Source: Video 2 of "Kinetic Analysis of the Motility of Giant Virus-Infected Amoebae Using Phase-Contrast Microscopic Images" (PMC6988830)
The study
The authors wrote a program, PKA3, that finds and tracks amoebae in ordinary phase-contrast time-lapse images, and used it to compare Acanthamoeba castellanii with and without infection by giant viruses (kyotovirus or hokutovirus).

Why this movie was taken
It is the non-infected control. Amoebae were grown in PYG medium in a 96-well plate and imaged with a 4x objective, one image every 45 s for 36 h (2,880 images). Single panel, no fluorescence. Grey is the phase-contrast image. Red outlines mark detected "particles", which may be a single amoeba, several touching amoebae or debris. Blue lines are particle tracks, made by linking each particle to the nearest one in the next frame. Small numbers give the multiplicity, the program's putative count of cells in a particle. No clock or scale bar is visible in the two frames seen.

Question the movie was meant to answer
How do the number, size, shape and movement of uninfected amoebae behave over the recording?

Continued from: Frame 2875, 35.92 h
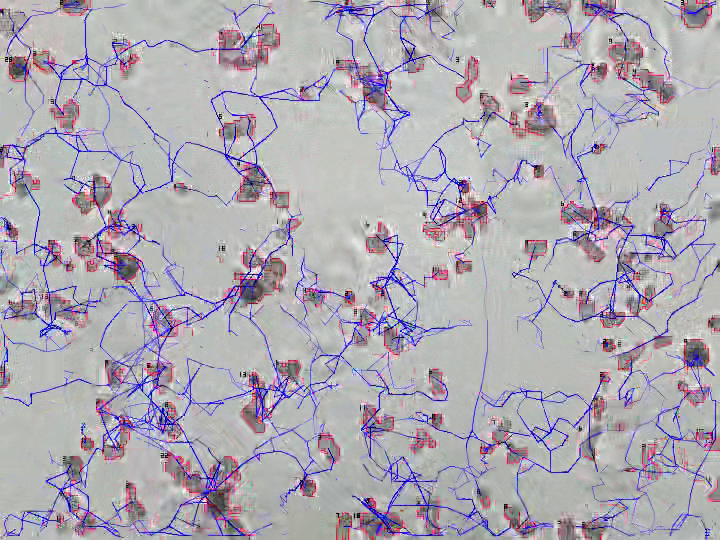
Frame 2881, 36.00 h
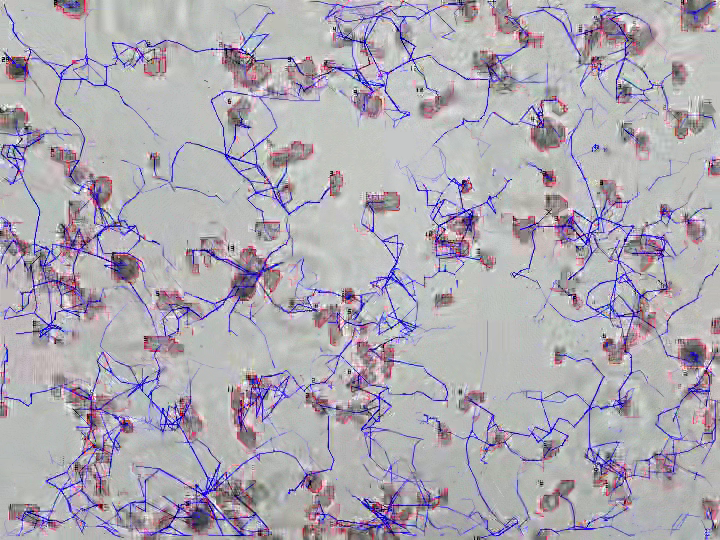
The two thick bodies in the left interior, which were crawling minutes ago, have paused again while ordinary amoebae beside them change places. Their bouts of movement were therefore short, which fits an actin front that forms and collapses. The dark body near the lower edge moves about one body width down and leftward, and the upper-right one continues slowly downward. Those at the left and right edges stay put.

Ordinary amoebae still separate: a chain-like group in the right interior appears to loosen within about five minutes. The picture breaks up in these last frames, however, so outlines shatter and fine shape is not trustworthy. A body with two lobes and a narrow waist near the upper centre could be a late fission, two touching cells or simply a blurred outline, and no separation is seen.

At the end of recording, uninfected amoebae remain attached and motile, without general rounding. About 95 sizeable outlines in the last hour or so before the picture breaks up, against about 40 at the start, make net proliferation likely, although immigration and fragmented outlines contribute and no division was resolved.

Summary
Uninfected *Acanthamoeba* trophozoites crawl over the well floor, feed on PYG and, in other work, extend Arp2/3-driven actin fronts and divide by fission. The culture begins sparse at 0 h, mostly with attached, elongated or irregular cells. By 4.5 h the amoebae follow long, turning paths without a shared heading, as expected if each front persists briefly and is then replaced. They meet, cluster and usually separate, often within 45 min. Sizeable outlines number about 40 at the start, 50 at 9 h and 60 at 13.5 h. They swell to 84 near 20.5 h, fall back to 65 by 22.25 h, and reach about 95 after 31.5 h, so fission probably enlarges the population beneath large swings from migration and clustering. From the first hours, some thick, dark bodies persist for hours with little net movement; later ones clearly alternate between resting and directed crawling, notably from 31.5 to 36 h. Near the end most amoebae remain attached and motile, without general rounding. The movie resolves neither actin nor any complete division.

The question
The movie answers this partly. Motility is clearest: the track length drawn per outline levels off by about 9 h and does not decline to 36 h, whereas in the companion hokutovirus movie it falls by more than half by about 10 h. Tracks in crowds include identity swaps, so this is not a speed. Shape stays mostly irregular or elongated, although coarse outlines hide fine protrusions and the last minutes are degraded. Number rises two- to threefold over 36 h. Net growth is likely, but immigration, splitting groups and fragmented outlines contribute. Size is least certain: the typical outline shrinks by about a third, which fragmented outlines could explain as well as smaller cells, while thick, dark bodies that may be piles become more numerous.

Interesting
1. Thick, dark bodies pause for hours, then crawl independently. One near the upper left held its spot for more than three hours before moving at about 34.2 h. They may be large, poorly spread amoebae or tight piles that lose and regain a dominant front. Multinucleate giants are possible, but in other work these formed without adhesion and none was found in an adherent culture [PMC7374626]. I am fairly sure of the switching, but unsure what the bodies are. Nuclear and membrane labels with an actin reporter at higher magnification would distinguish these.

2. Contact rarely holds cells together or stops crawling. At 34.5–34.6 h a crawling thick body and a crowd came against a resting body, then left it in place, suggesting weak cell–cell adhesion relative to traction. Hokutovirus-infected amoebae instead form lasting bunches, which added galactose inhibits [PMC7966940], and large clumps build up in the companion movie. I am fairly confident for ordinary uninfected cells; swaps obscure individual encounters. Sparse fluorescent labelling, tracked at several densities with and without virus or galactose, could measure contact duration.

3. Two thick bodies moved together at 32.8–32.9 h and might have been joined. In other work, ordinary adherent cells round up and split without a bridge, while multinucleate ones pull apart through a cytosolic bridge [PMC7374626]; touching neighbours would look the same here. My confidence is low. Faster, high-resolution imaging with nuclear and myosin II markers would test this, with myosin inhibition showing whether separation needs contractility.

